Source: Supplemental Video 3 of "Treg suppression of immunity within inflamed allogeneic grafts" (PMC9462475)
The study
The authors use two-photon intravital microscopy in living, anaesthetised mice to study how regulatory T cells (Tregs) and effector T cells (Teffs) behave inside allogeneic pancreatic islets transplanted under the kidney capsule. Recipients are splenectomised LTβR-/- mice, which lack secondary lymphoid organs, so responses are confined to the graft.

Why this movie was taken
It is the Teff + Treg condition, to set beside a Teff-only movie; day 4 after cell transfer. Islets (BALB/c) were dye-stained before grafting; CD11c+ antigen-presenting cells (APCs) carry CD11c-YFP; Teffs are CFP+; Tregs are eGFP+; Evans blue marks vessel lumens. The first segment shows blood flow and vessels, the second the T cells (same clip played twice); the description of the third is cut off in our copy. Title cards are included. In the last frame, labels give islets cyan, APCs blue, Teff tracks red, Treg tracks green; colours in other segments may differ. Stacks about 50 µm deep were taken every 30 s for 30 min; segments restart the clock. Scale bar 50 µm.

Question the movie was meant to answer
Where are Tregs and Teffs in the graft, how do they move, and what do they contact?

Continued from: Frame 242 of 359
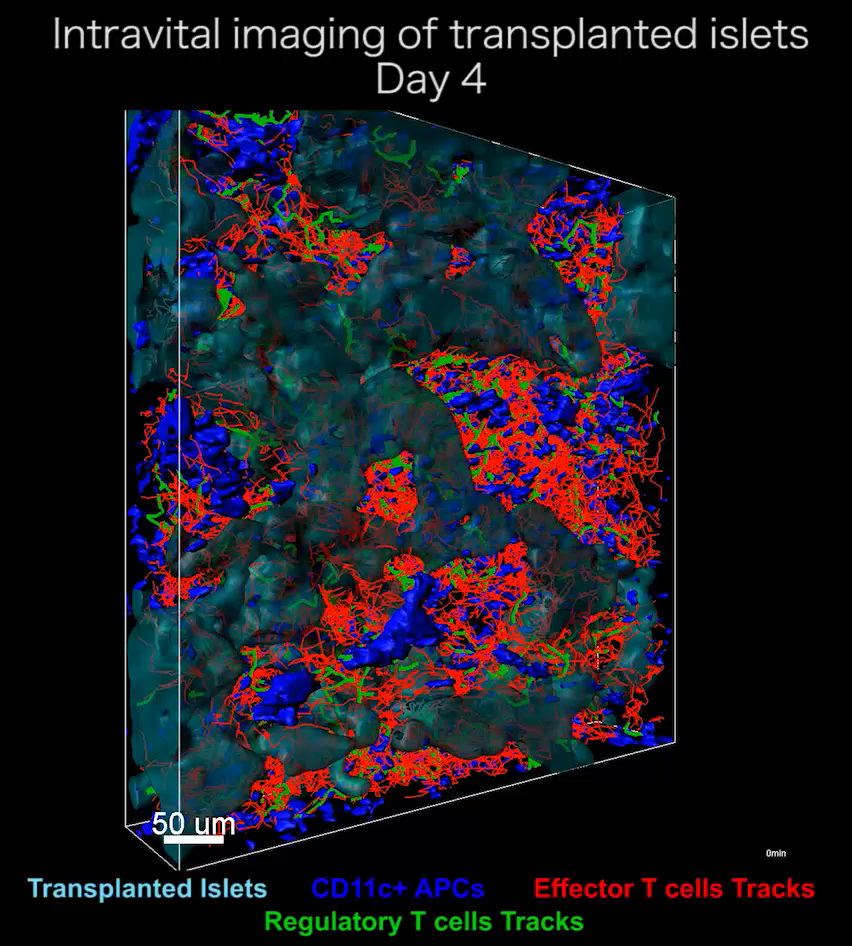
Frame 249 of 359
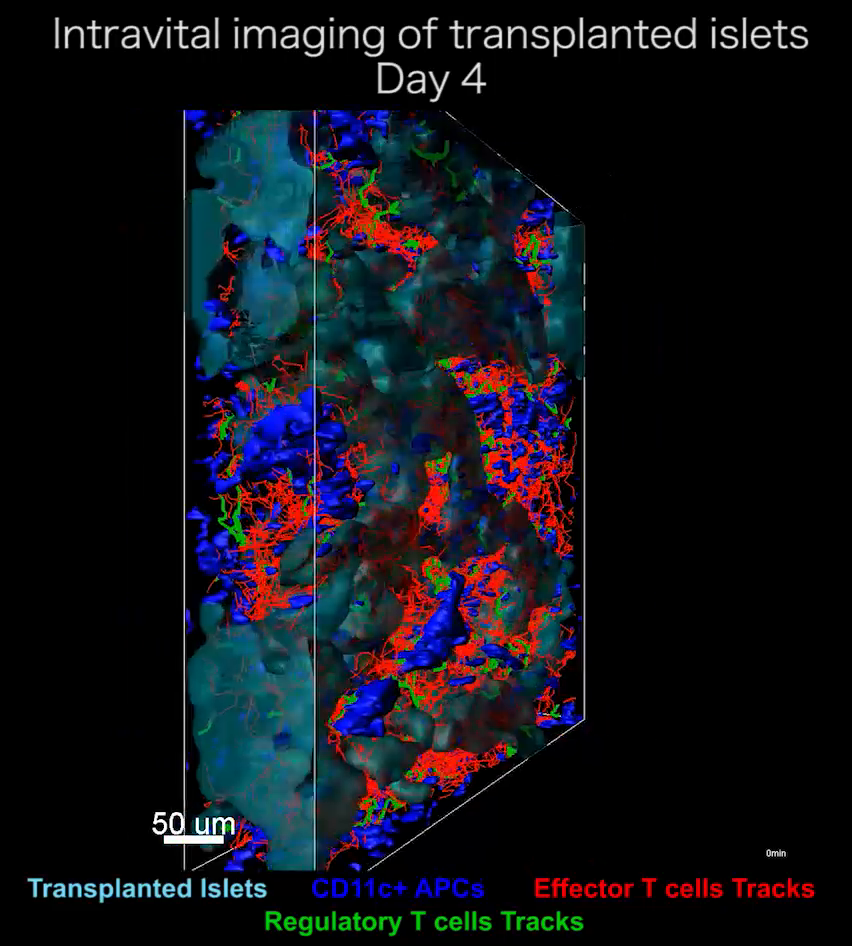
The cells have not advanced in time: the clock still reads 0 min and the reconstruction turns nearly side-on, so this interval again informs only about depth. The islets and the spaces between them both extend through the imaged tissue, so T cells have routes around the donor clusters at several depths. In the side-margin pocket, Teff paths mesh around and below a bulky APC mass, with a few Treg paths along its outer edge. This supports a shared APC-rich niche, though not simultaneous contact.

The large islet walls above and below that pocket show only sparse, faint Teff and Treg paths, which suggests that most T cell traffic at this margin stays between islets. Dense islet tissue probably offers fewer paths or fewer APC cues, but its surface may also hide tracks. A reddish haze of Teff paths persists within the central islet's outline as the angle changes; some Teffs may have entered it, but passage behind it remains possible.

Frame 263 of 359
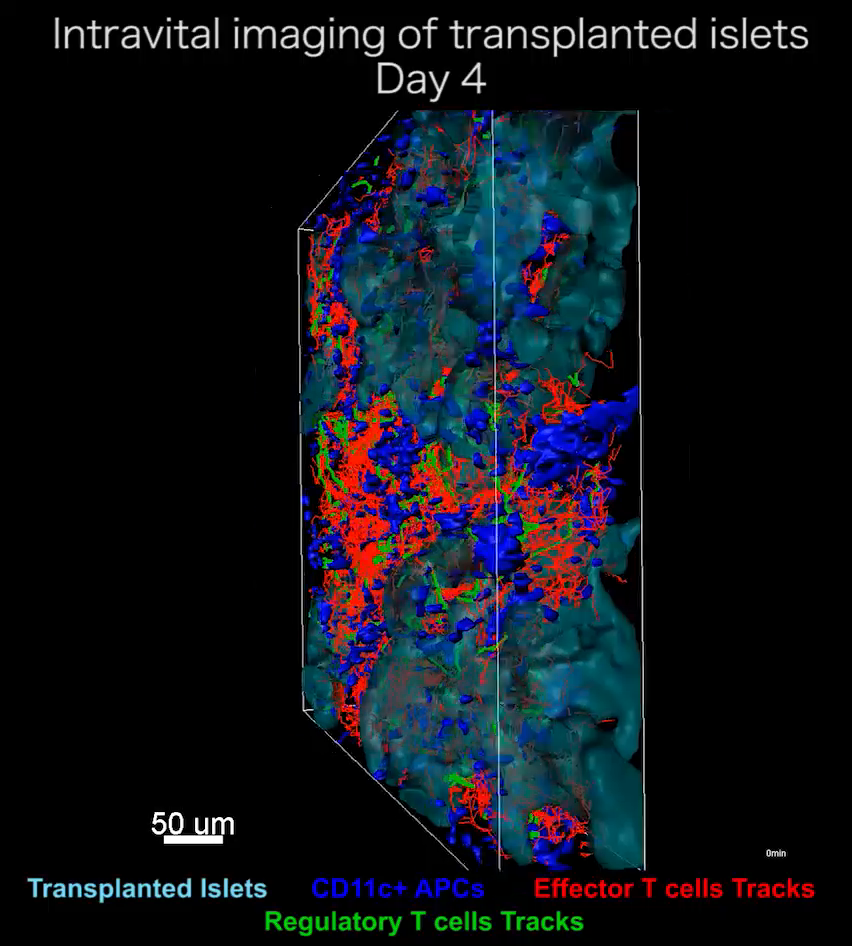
The T cells and APCs still do not advance in time: the clock stays at 0 min while the graft turns through edge-on to its opposite face, so all change here is viewpoint. Edge-on, Teff paths in the side-margin pocket fill most of the imaged depth below the bulky APC mass, while Treg paths bunch toward the opposite face beside another APC clump. This refines my "outer edge" description: some Tregs probably worked around those APCs, within reach of Teffs, though simultaneous contact remains unproven.

From the opposite face, Teff paths again pack the inter-islet spaces with interwoven Treg paths, so the shared niche spans the depth. The APCs there appear as many small bodies, including over islet surfaces. They may be dispersed cells sampling islet tissue, but weaker signal at depth could fragment larger ones. Faint paths and small APCs also show through the lower islet, making sparse entry more plausible without settling it.

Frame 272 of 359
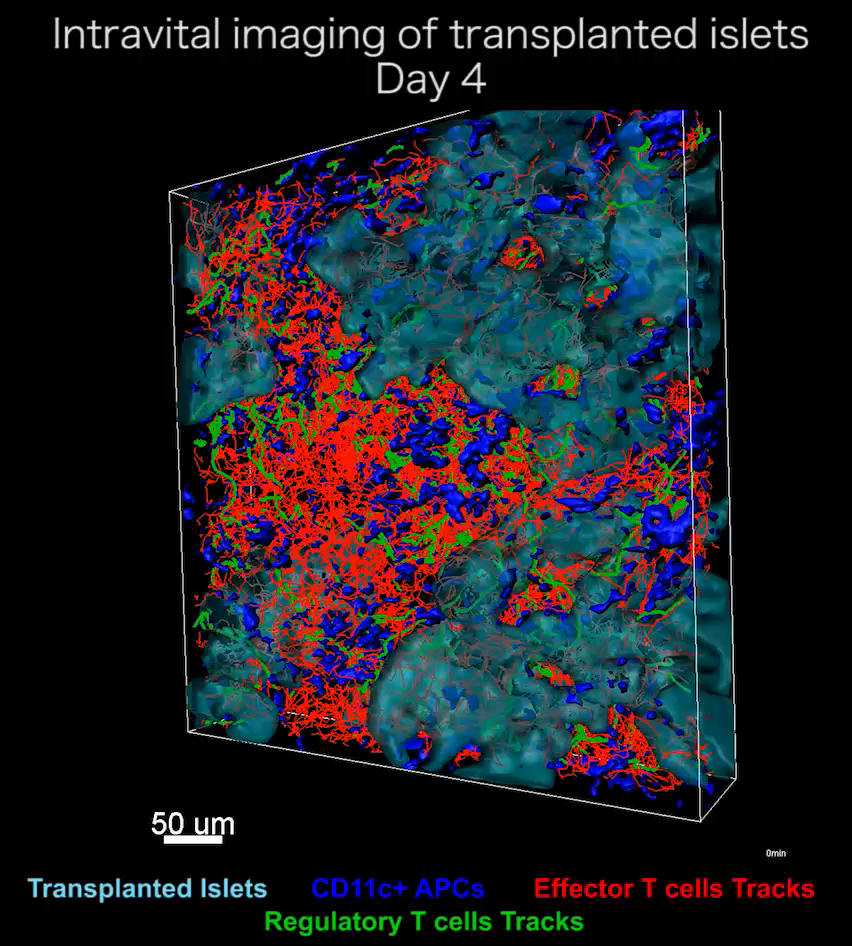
T cells probably reach the islet interior through small gaps in the donor tissue as well as along its outer margins. The clock stays at 0 min while the reconstruction opens from near edge-on to an oblique view of the opposite face, so no cells move and the density of paths is unchanged. Teff paths form a loop roughly 35 µm across in a small opening in the upper islet, and a neighbouring opening holds mixed Teff and Treg paths with an APC. These stay set within the islet as the angle changes, so the gaps are real. They may be perivascular channels, but this segment shows no vessels, and neither opening proves entry among endocrine cells.

Treg behaviour may vary within the central niche: compact Treg paths lie beside the large APC cluster, while longer, curved ones run along its outer side. APC contact could confine some Tregs, which refines my description of central Treg paths as mostly short, though foreshortening and broken tracking remain alternatives.

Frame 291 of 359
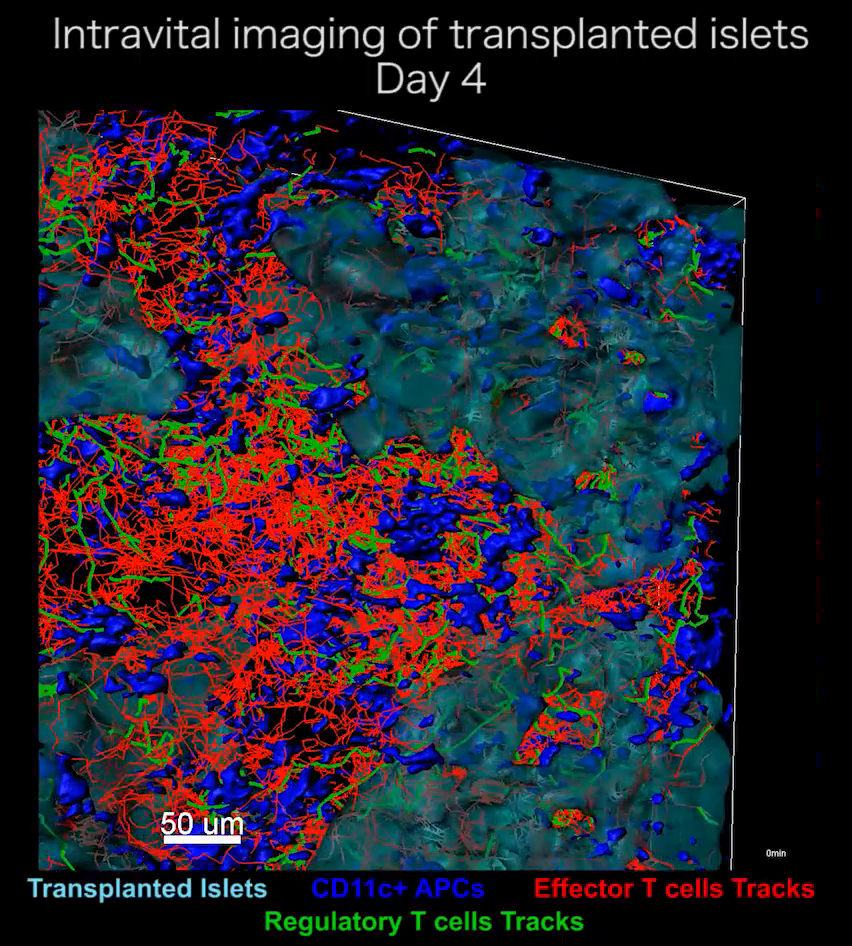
The T cells have not moved in time: the clock stays at 0 min while the reconstruction swings through face-on to the opposite oblique and enlarges. The closer view shows that Teffs and Tregs used much of the central niche unevenly. The Teff mesh, which looked nearly solid, opens around path-poor holes roughly 30-50 µm wide, with Teff and Treg paths and APCs along their edges. These may be vessels that crawling T cells skirt, in line with the APC-poor voids seen earlier, but no vessels are displayed and dense matrix or untracked cells are possible.

Treg paths beside the large APC cluster stay compact from this new angle, while those nearer the holes still run about 50 µm or more. Foreshortening is therefore a weaker explanation, and local confinement by APCs more likely, though broken tracking remains possible. In the islet facing the lower hole, Teff paths and a small Treg knot stay within its outline through the turn, favouring sparse entry over passage behind it, without excluding surface crawling.

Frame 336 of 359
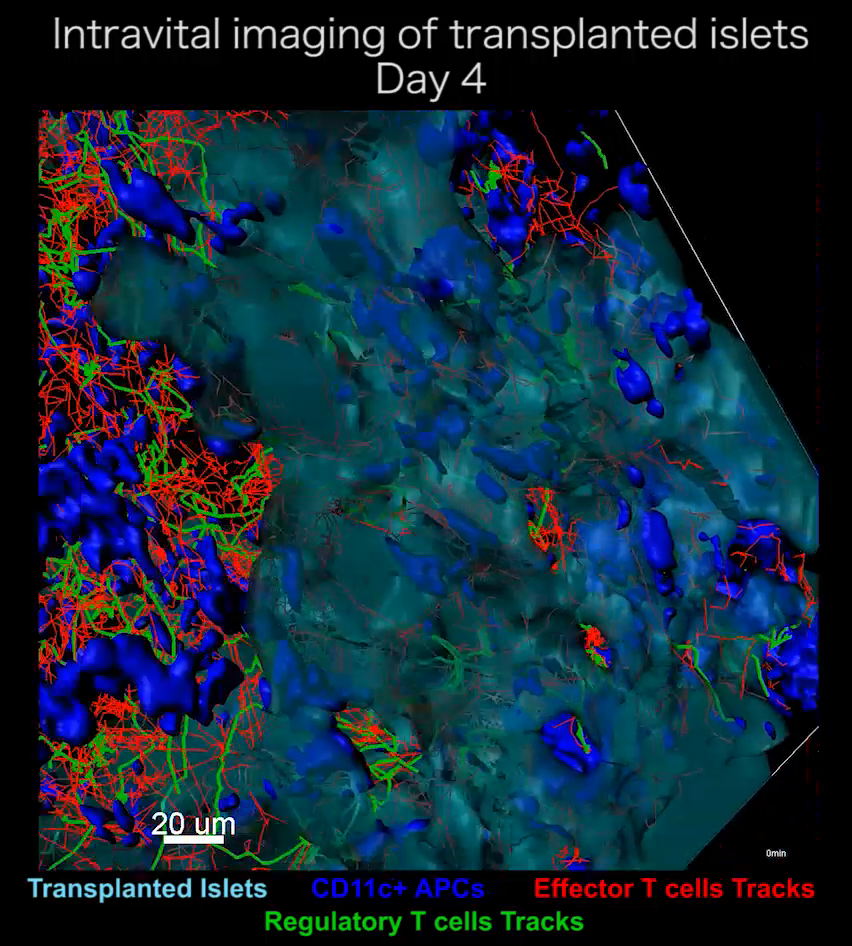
The T cells have still not advanced in time: the clock stays at 0 min while the view closes in on the upper islet, turns and backs out, showing how immune cells used its interior. T cell traffic there is concentrated in small pockets. A tight Teff mesh fills an opening roughly 20-30 µm wide, and Treg paths cross it too, so this pocket, which I described as a Teff loop, is shared. A smaller neighbour holds a mixed knot, and another has short Treg and Teff paths beside one APC. These may be local sites where Tregs can restrain APCs or Teffs, but paths pool different minutes and do not show contact or suppression.

Elsewhere, many APCs and thin, sparse T cell paths show dimly through the islet surface, and one Teff path follows a curved furrow. Together these favour limited entry along clefts, probably perivascular, although the mesh comes and goes with viewing angle and so lies below the surface, perhaps in a gap that runs between islets. The dense central mesh ends abruptly at the islet margin, so most tracked movement seen here stayed outside. That could reflect fewer routes or Treg restraint; comparison with the Teff-only movie is needed to weigh them.

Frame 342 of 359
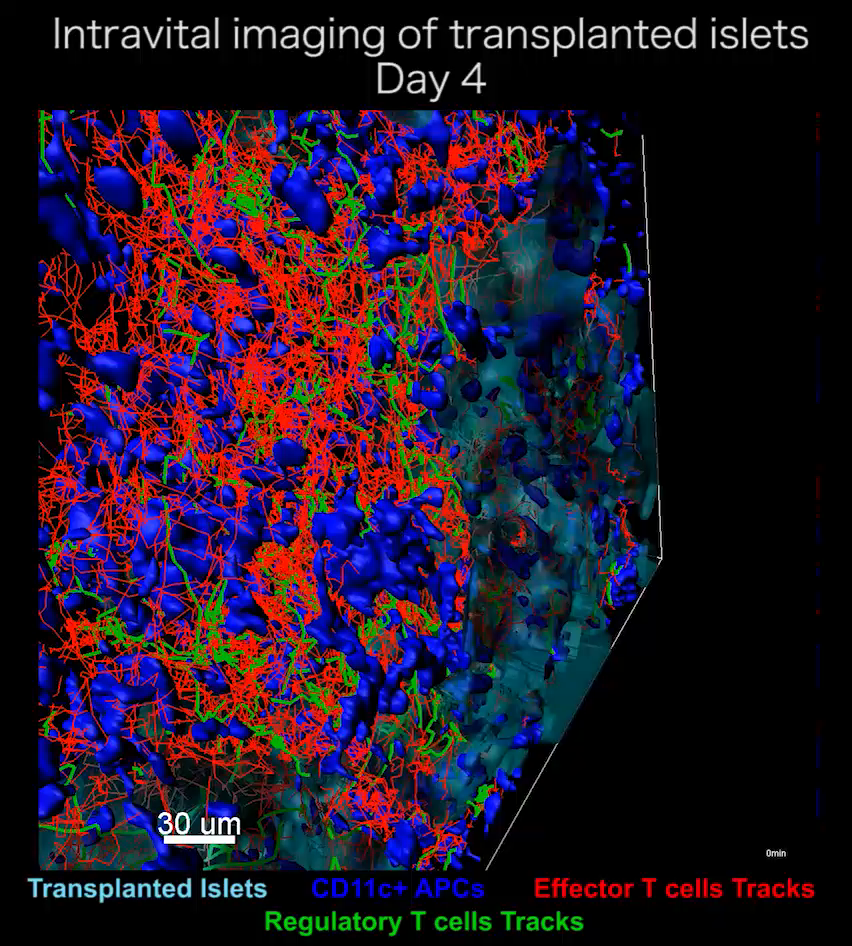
The T cells have not advanced in time: the clock stays at 0 min while the reconstruction turns obliquely from the upper islet to the central niche. Its APCs appear as many separate bodies enmeshed in Teff paths, so a Teff crawling there would probably meet another APC within a few tens of micrometres. The mesh looks denser partly because this angle looks through more tissue.

The largest APC mass stays cohesive through the turn and spans roughly 60 µm, too broad for a typical single cell. It is probably several abutting APCs, although surface rendering could merge neighbours. A compact Teff patch lies along one side and short Treg paths along another, in keeping with both populations searching locally around shared APCs; contact and suppression remain unproven.

Within the foreshortened upper islet, APCs and dim Teff and Treg paths stay inside its outline. This favours pockets that extend in depth, perhaps as channels, but paths behind the translucent surface could also contribute.

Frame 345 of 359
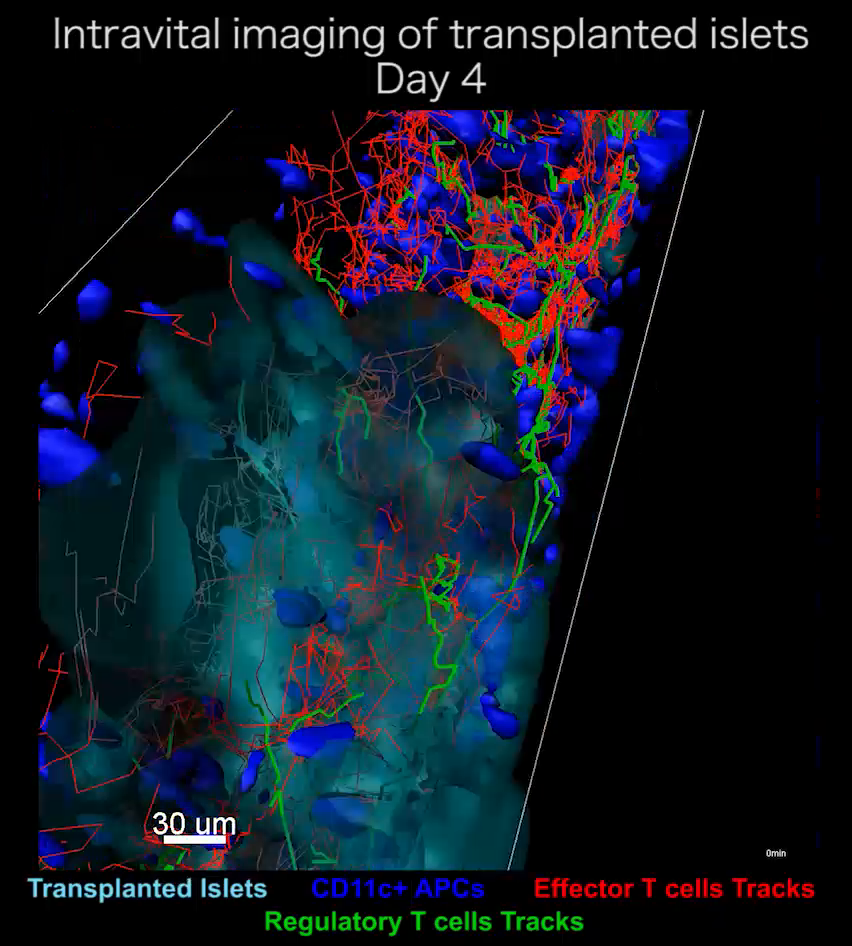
T cell traffic appears to be channelled around an islet on the other side of the central niche rather than spread evenly through it. The clock stays at 0 min while the reconstruction turns to near side-on and swings across the niche, so no cells moved and the islet now in view is probably not the one with the openings. The dense Teff mesh stops at this islet's rounded shoulder and tapers into a narrow seam between islet and APCs. A compact Teff patch sits at its mouth, and several Treg paths continue along it, together covering about 100 µm. The seam may be a perivascular or matrix-guided route that brings Tregs past both APCs and Teffs, but no vessels are shown, and the edge of the imaged volume also cuts it short.

Over the islet, a Treg path combines a tight knot with a run of roughly 50 µm, and a small Teff mesh lies beside an APC. These paths are bright, so they probably follow the near surface or exposed clefts; dimmer ones may lie within or behind. On the islet's other side, APCs and Teff paths are sparse, in keeping with APC-rich tissue holding most Teffs.

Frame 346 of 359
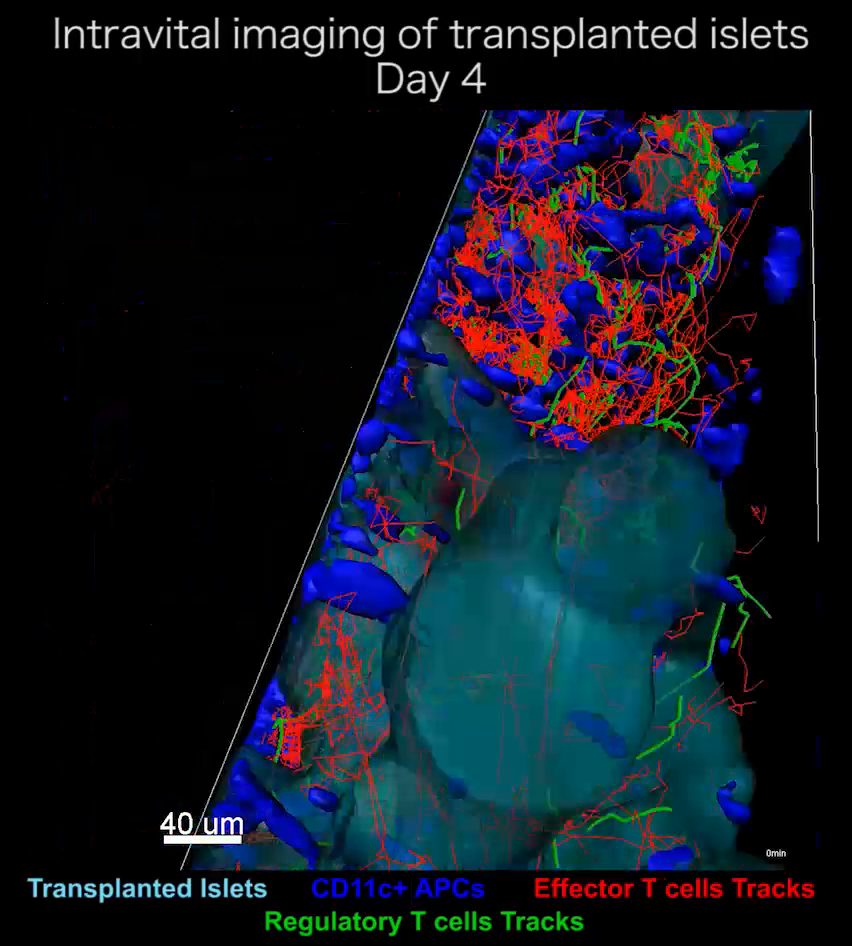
The Teffs and Tregs have not moved: the clock stays at 0 min while the graft turns to show another side of the islet across the central niche, probably the large islet beside the vessel junction. From here, T cell use of this islet looks strongly one-sided. Its smooth, rounded lobes carry few APCs and only faint, sparse Teff paths, whereas a Teff mesh fills the cleft between it and the neighbouring islet tissue, with a Treg path inside a tight Teff knot about 20-30 µm across. An intact islet face probably offers crawling cells few routes or cues, though its surface may hide deeper paths.

In the central niche, the mesh resolves into dense Teff patches between APCs, several against the islet margin, while a Treg path of nearly 100 µm curves along the sparser outer side. Teffs thus probably searched repeatedly at local sites while some Tregs ranged between them. The tapering seam I described is less distinct from this angle, so its channel shape was partly a matter of viewpoint.

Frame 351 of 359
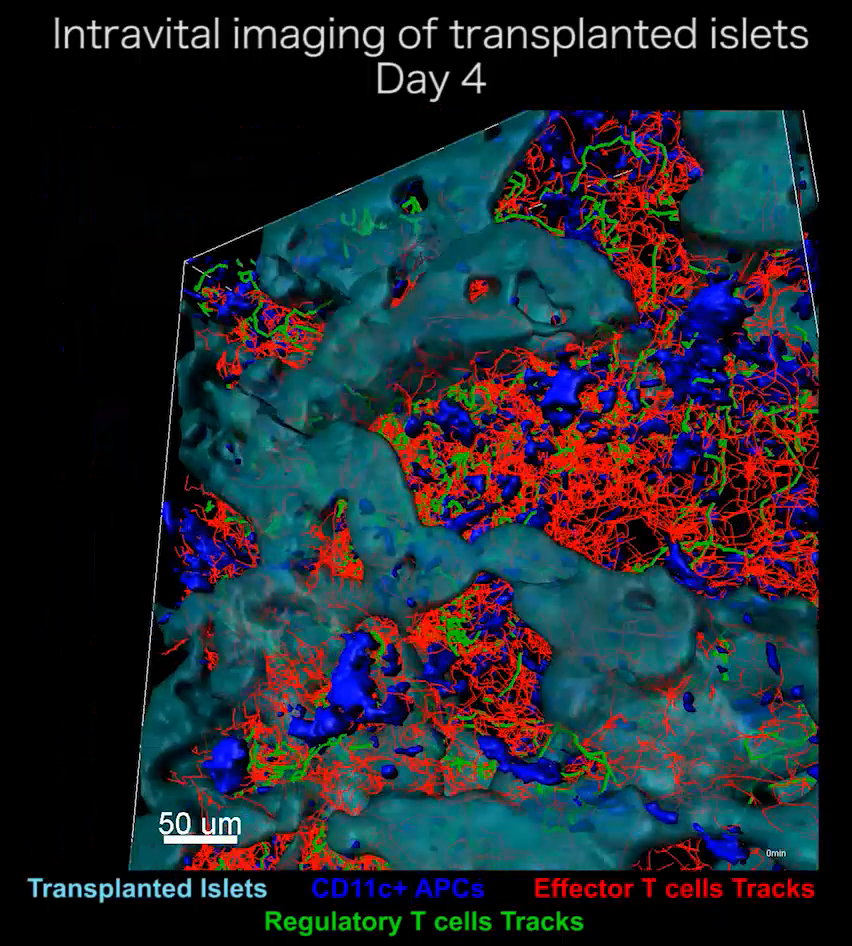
The T cells have not moved: the clock stays at 0 min while the graft turns back toward face-on. Seen whole, the islets form near-continuous partitions, and Teff traffic fills the compartments between them, from the central niche to an enclosed pocket roughly 90 µm wide. Treg paths enter every large compartment, including a compact knot within that pocket's Teff mesh and longer runs in the upper niche, so Tregs probably survey the whole infiltrate rather than one border. Shared APC-rich territory permits local restraint but does not demonstrate it.

Teff and Treg paths show dimly across much of the smooth islet below the central niche too, so its use is less one-sided than the last view implied. The upper islet has small openings on this face as well, one holding a tight Teff mesh and another an APC beside a furrow. They do not seem to line up with the openings on its opposite face, so the upper islet is probably perforated at several separate places, which would give T cells local, perhaps perivascular, routes into or through it.

